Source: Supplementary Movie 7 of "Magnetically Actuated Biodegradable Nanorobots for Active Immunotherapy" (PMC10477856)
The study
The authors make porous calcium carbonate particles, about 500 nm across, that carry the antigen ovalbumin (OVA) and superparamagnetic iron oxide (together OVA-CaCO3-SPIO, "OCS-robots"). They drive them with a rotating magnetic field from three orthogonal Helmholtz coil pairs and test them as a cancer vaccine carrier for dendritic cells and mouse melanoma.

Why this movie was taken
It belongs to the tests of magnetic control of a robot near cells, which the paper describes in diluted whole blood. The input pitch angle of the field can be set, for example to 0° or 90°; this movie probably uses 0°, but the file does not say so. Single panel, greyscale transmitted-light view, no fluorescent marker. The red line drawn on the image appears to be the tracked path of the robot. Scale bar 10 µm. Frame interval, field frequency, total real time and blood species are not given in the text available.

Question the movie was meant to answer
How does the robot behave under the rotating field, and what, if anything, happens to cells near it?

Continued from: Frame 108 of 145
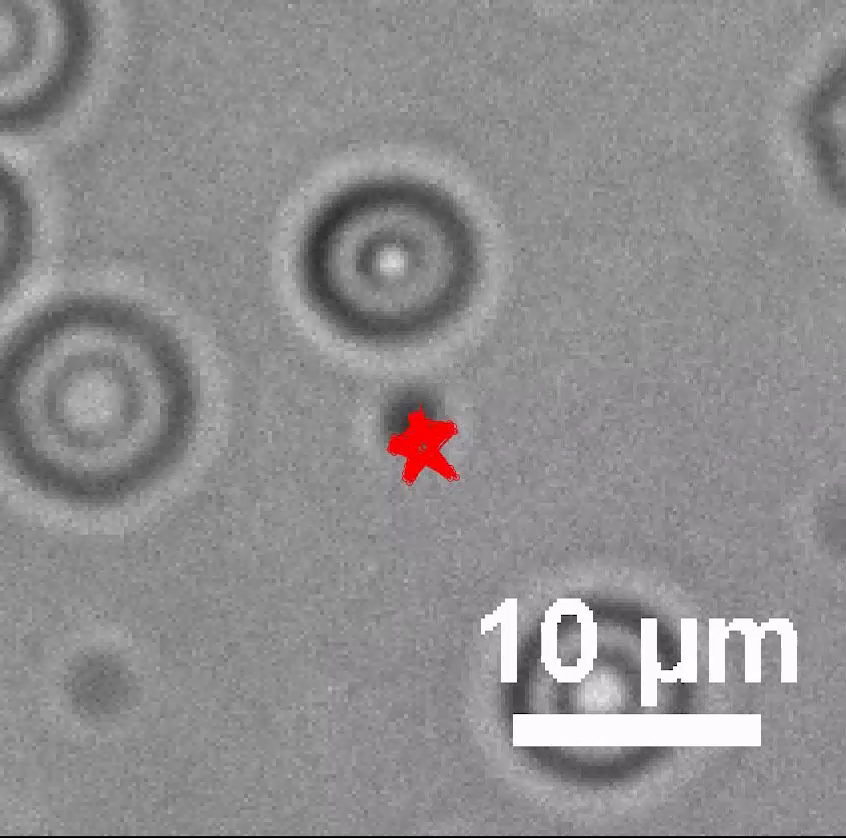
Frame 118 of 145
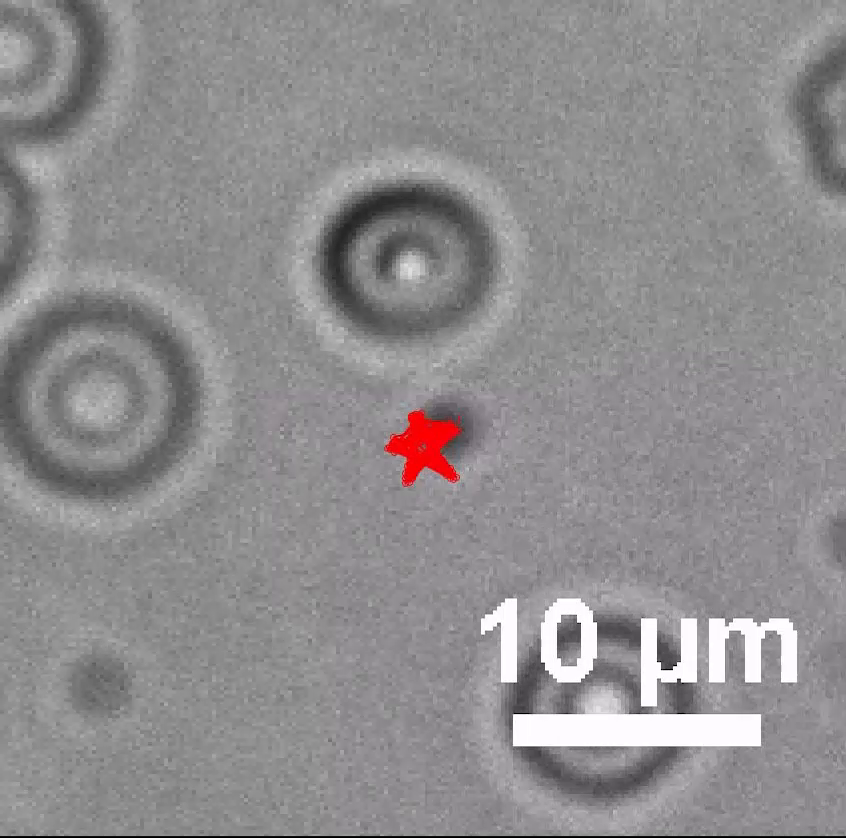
The robot keeps turning in place, while the red cell creeps clockwise and no longer moves away. The robot's images pass in order from the cell's near side, across the opposite flank, underneath, up the other side and past the cell again; the true number of turns is larger, because images catch it only about once per turn.

The cell shifts about 0.7 µm, roughly 5° clockwise, at 7.5–7.8 µm from the orbit centre, so its recent outward motion has paused. Most of the shift comes early in the interval. A clear gap persists, ruling against pushing. Weak swirl fits the direction, but the adjacent cell shifts about 0.2–0.3 µm the same way and the cell across the robot moves about 0.6–0.7 µm mainly outward, so drift and Brownian motion probably contribute.

The red cell's bright centre lies slightly off-centre, its rim is unevenly dark and its outline has become slightly oval, about 7.2 by 6.4 µm. With the robot well clear, a flattened cell tilting is more likely than deformation by contact. Its outline remains intact.

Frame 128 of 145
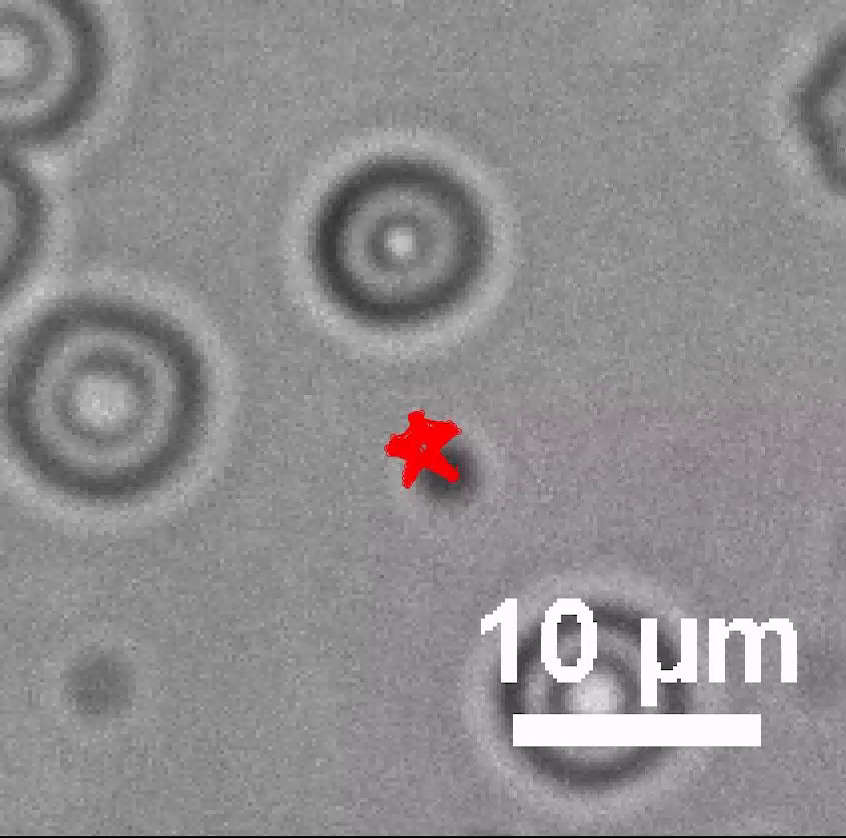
The robot keeps turning but no longer carries the red cell around. Its images go from its near side under the orbit centre, up the opposite flank, past the cell and down again, while it makes more turns than they show. Meanwhile the cell moves about 0.8 µm mainly outward, from about 7.6 to 8.4 µm, and slightly counterclockwise, against the expected swirl. The pause in its retreat was therefore temporary.

The two largest steps are only about 0.4 µm each, one with the robot seen on the far side and one on the near side, so they do not follow its position. A clear gap remains, so contact is unlikely. The cell across the robot shifts about 0.6–0.7 µm in nearly the same direction, while the adjacent cell moves about 0.3 µm the other way, so uneven background flow and Brownian motion are the more likely causes.

The red cell's rim and rings become more even and its outline rounder again, supporting reversible tilt, and it stays intact.

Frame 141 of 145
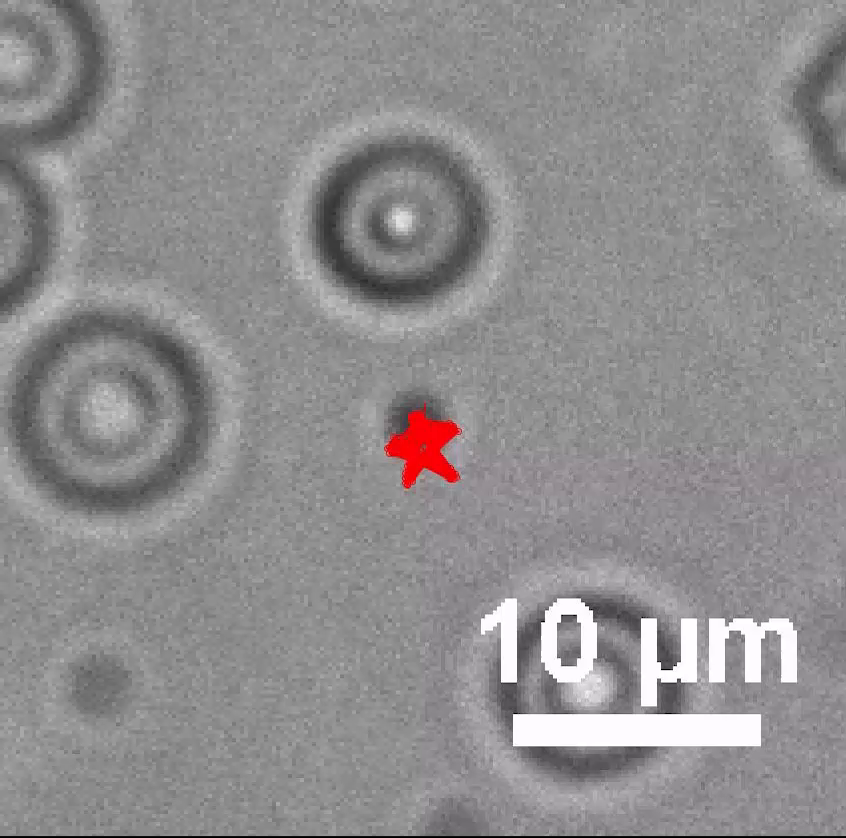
The robot still turns in place, but the red cell, now far from it, behaves much like a freely diffusing cell. The robot's images go from its lower flank, underneath, up the other side and past the cell around an unmoved centre, with further turns unseen between them.

The cell retreats about 0.4 µm, returns to about where it began, then drifts about 0.9 µm outward, ending some 9.2 µm from the orbit centre with almost no clockwise advance. Because the robot circles about once or more between images, these movements cannot be matched to its passes, and an oscillating flow is neither shown nor excluded. A gap of about 3 µm or more remains, excluding contact.

The adjacent cell moves about 0.5 µm roughly opposite and the cell across the robot about 0.4 µm inward, so Brownian motion and uneven flow probably dominate. The early transport has thus not persisted at this distance, and the cell remains nearly round and intact.

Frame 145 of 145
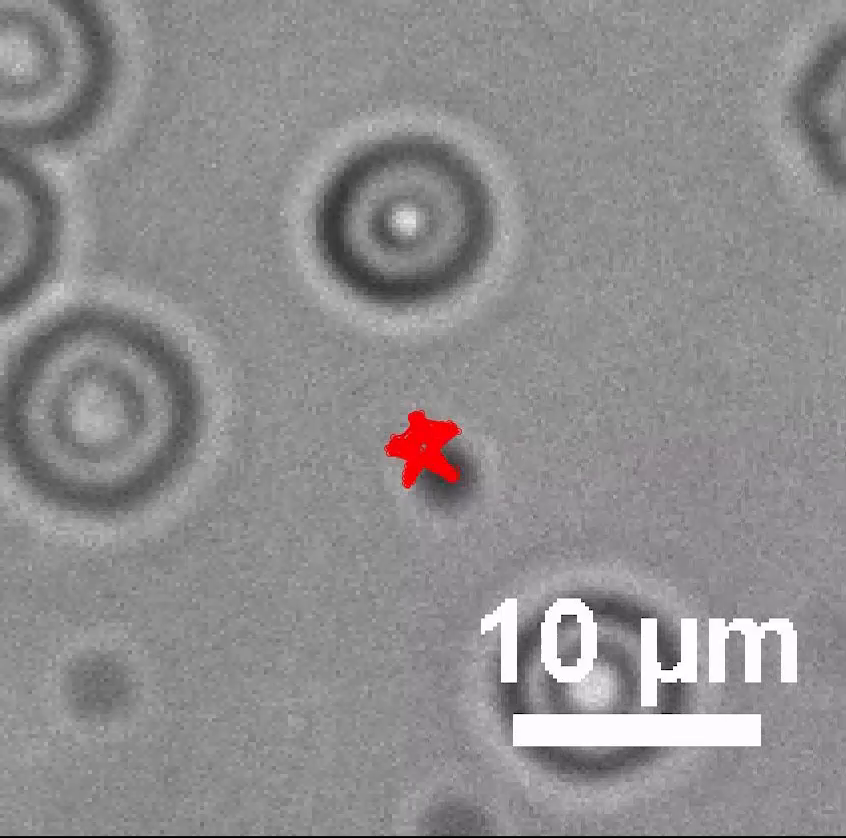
The robot is still turning in place, and the red cell it once carried is now almost still. The robot is seen on the cell's side, over the top of its orbit and at the lower far flank, probably after more than two full turns. The cell shifts only about 0.2 µm and stays about 9.1–9.2 µm from the orbit centre. That shift is clockwise, but too small to credit to swirl. The adjacent cell moves about 0.4 µm outward while the pair beyond it moves about 0.2–0.3 µm the opposite way, so Brownian motion and uneven flow still dominate.

Over the whole movie, the robot goes nowhere, which fits a field turning roughly in the image plane: it supplies torque without the rolling that would produce travel. Strong transport of the red cell occurred only within about 5–6 µm of the orbit centre, about the range where the robot's image could reach the cell's rim. Dragged fluid and repeated close contact are both possible causes. The cell ends nearly round, with no visible rupture or lasting dent; subtler membrane injury cannot be excluded.

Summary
Iron oxide in the OCS-robot lets the rotating field turn it, and the moving robot stirs the viscous fluid around it. The nearby cells, probably red blood cells, have no such handle and move only when carried. The robot circles a fixed centre in an orbit about 2.4 µm across from the first images to frame 145; nothing shows it at rest. Its early track crosses the orbit twice per new image, so it makes at least 1.2 turns between images if it turns clockwise.

The nearest cell is swept clockwise from one side of the robot to the other. It advances about 140° between frames 21 and 60, over at least 27 such turns or only about 5° per turn, then about 35° more by frame 81 and about 20° more by frame 118, with almost no net advance later. By frame 70 it lies about 12 µm from where it began. Its speed around the robot falls about fivefold as its distance rises from about 5 to just over 6 µm. As it moves out to about 9.2 µm, its motion becomes hard to distinguish from that of its neighbours. Dragged fluid and repeated close contact could both contribute around frames 28–76, when their images meet. The cell ends nearly round and intact.

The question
The movie, which its authors title as a robot transporting a single cell, answers this partly. The robot circles in place without net travel. Its apparent sense is clockwise, which the cell's path supports (frames 31–60), but the apparent order of positions alone could also come from counterclockwise turning, and sampling hides the true speed.

One close cell is carried around it without visible capture, lasting dent or rupture. Around frames 65–81 the robot passes and leaves it behind, arguing against firm adhesion. This is local, temporary carriage, not delivery to a chosen place. More distant cells show no common swirl. Blurred images leave contact unproven, and subtle membrane injury would be invisible. The pitch angle, frequency and real time are unknown, and only one cell was strongly affected, with no field-off period.

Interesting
First, the robot may be tethered. Its orbit centre stays fixed while much larger cells drift 1–3 µm, and a small stationary body that moves less than 0.1 µm shows that the camera and stage are steady. In the companion movie in buffer at 5–11 Hz, robots travel along nearly straight paths without such an orbit and look about 1 µm wide, against about 1.6 µm here. A cluster or chain pivoting on the glass would fit this better than a free sphere spinning. Moderate confidence; test with non-stick glass, focus stacks and field-off recordings.

Second, transport may need near-contact. The flow of a free point rotor falls only as the inverse square of distance (PMC7614617), about 1.5-fold between 5 and 6.2 µm, far less than the observed drop. The drop falls where the robot's image stops reaching the cell's rim, though drag from the glass or the cell's own size could also steepen it. The cell's outward drift, and the cell across the robot ending about 2.5 µm closer, also need more than a pure swirl. Low to moderate confidence; test with tracer beads, faster imaging, varied frequencies and many cells.

Third, the carried cell stays almost circular while the robot sweeps its edge, but becomes slightly oval, about 7.2 by 6.4 µm, near frame 118 with the robot well clear, then nearly round again. A flattened disc tilting fits this better than a swollen sphere or a dent. Low to moderate confidence; test with three-dimensional imaging in isotonic buffer, plus haemoglobin-release and membrane-integrity assays.

